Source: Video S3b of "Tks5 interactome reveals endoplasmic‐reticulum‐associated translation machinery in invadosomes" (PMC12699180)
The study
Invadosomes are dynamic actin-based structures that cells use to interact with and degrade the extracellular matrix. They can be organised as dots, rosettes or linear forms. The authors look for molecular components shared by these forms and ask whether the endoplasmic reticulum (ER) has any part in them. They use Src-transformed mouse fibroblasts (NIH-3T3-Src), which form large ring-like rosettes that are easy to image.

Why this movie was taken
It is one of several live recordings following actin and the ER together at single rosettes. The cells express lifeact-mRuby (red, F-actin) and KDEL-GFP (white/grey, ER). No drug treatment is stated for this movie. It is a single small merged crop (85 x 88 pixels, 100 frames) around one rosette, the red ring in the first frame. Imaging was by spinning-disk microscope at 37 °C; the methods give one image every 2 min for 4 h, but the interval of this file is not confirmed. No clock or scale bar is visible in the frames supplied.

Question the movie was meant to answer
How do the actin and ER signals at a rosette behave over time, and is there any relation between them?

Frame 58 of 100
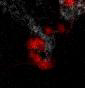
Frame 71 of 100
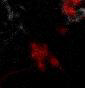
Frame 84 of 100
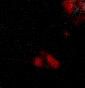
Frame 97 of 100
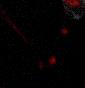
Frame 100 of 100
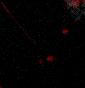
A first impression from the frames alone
Left-behind actin dots keep fusing and splitting without visible ER or an attached cell body. Seen: the remnant splits into two clusters (84), makes a small cup, becomes three dots (88), one patch (91), then two unequal dots (94 to 100) whose strengths trade. No clear ER lies there from about frame 72. A straight F-actin bundle runs toward the dots but does not reach them. The earlier notes, using a wider view, place the cell margin behind this site. Inference: if that is right, the dots are not inert debris but membrane-enclosed cytoplasm with working actin turnover, perhaps at the end of a retraction fibre, similar to a cytoplasmic fragment or migrasome-like body. Alternatively, a very thin, ER-free lamella may still cover them. Either would make this an invadosome remnant that outlasts its connection to the ER network.

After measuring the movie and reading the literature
Last actin dots flicker while fading away
In one collapsing invasive actin ring, after the endoplasmic reticulum had visibly withdrawn, the last actin spots kept splitting and swapping brightness for about 26 frames while steadily fading, at what is probably the tip of a retreating cell corner.

Invadosome rosettes in Src-transformed fibroblasts normally end by disassembly. The question was whether the last dots of this collapsing rosette are an active remnant separated from the cell. The tests that would decide it (membrane or cytosol marker, Tks5, photobleaching) cannot be run on these files.

The observation holds for one remnant of one. Two clusters, cup, three dots, one patch and two unequal dots are there. A satellite dot close by stays steady (peak CV 0.13 against 0.53-0.61), which argues against drift and focus. Some measurements point the other way: site changes correlate -0.56 with ER sharpness, an intact rosette also changes at 102-105, and the final fade is shared with the satellite. Focus may colour single frames and the ending, but hardly explains two neighbouring dots changing oppositely. The remnant is also dying throughout, losing about three quarters of its signal between frames 84 and 100.

The file is a frame-for-frame crop of Video S1, which shows the surroundings and 141 more frames. A straight bundle lies between cell body and dots in about 88-104 and touches them in some frames. The dots alternate until about 110; then one still dot fades, with a curved actin arc well inward of it. I infer podosome-like cores at the tip of a retracting corner. I do not claim that activity needs the fibre: the remnant remodels at 80-86 before the bundle is visible and alternates at 106-110 after it is gone, and a small faint dot would look still anyway. A second remnant in the same cell, ER-poor in 9 of 15 sampled frames, never detaches and cannot test this.

'Without visible ER' is right, within a display whose lowest grey levels are clipped. 'Without an attached cell body' is not shown for frames 84-100: a fibre points to the dots for much of that time, and a thin lamella cannot be excluded. Dim haze ends at the dots, but similar haze fills the apparent gap between cells. The sealed-fragment reading stays possible and unproven.

The paper reports ER loss with collapse and actin events after collapse under cycloheximide with ER present, not these late dots. The nearest opened paper, PMC5765046, already shows rosette fission and disassembly near the cell edge in this cell type. No repeat was seen in sampled frames of three independent movies. What remains is one modest, real event; the frame interval is unconfirmed.

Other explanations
1. Sealed cytoplasmic fragment or migrasome-like body with its own actin turnover: about 15%. For: alternation at 106-110 without a visible bundle. Against: a bundle points to or touches the dots for much of the active period, and the dots dwindle rather than persist. 
2. Thin ER-free lamella covering the dots throughout: about 15%, and not excluded, especially for 84-100. For: dim green haze reaches the dots and is zero beyond; remodelling at 80-86 with no visible bundle. Against: similar haze (about 1.2-1.7) fills the apparent gap between the two cells, so haze does not prove cytoplasm. 
3. Focus, drift or display as the main cause: about 5%. Against: the satellite dot is steady (CV 0.13) and the two loci, 10 px apart, change in opposite directions. For: the -0.56 correlation with ER sharpness, the dip of an intact rosette at 102-105, and the shared final fade. Focus may therefore contribute to single frames and to the final disappearance.

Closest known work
Nearest, opened by keyword: PMC5765046. In Src-transformed NIH3T3, rosettes form de novo or by fission; most de novo rosettes eventually disassemble; assembly and fission lie largely within 5 um of the cell edge. Same: cell type, splitting, disassembly as normal fate. Left as new: only that the last dots of one rosette keep rearranging after visible ER has gone. 
PMC12699180 (source, opened): ER loss with collapse; not the late dots. 
Search openings only, not opened: PMC10718147 and PMC7617726 (migrasomes on retraction fibres); PMC10202956 (podosome oscillation in immune cells). 
PMC3608619: keyword search gave no match. 
No hit among the searches described ER-free invadosome dots at a retracting corner.

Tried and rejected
'Dots are active only while tethered by the fibre': dropped as a claim, because they remodel at 80-86 and alternate at 106-110 with no visible bundle. Green haze as a map of cytoplasm: rejected, since the apparent gap between cells is as bright; my first gap box overlapped the neighbour cell and was discarded. Red haze as a cytosol marker: clipped to zero. Focus as the main cause of flicker: rejected with the satellite control, but with the contrary measurements listed. Exactly equal lobe sums at 102-103 (2814 each): raw pixels show different dots, so a coincidence. Peak listing for the second remnant was cut off by the output limit, so its changes are by eye.

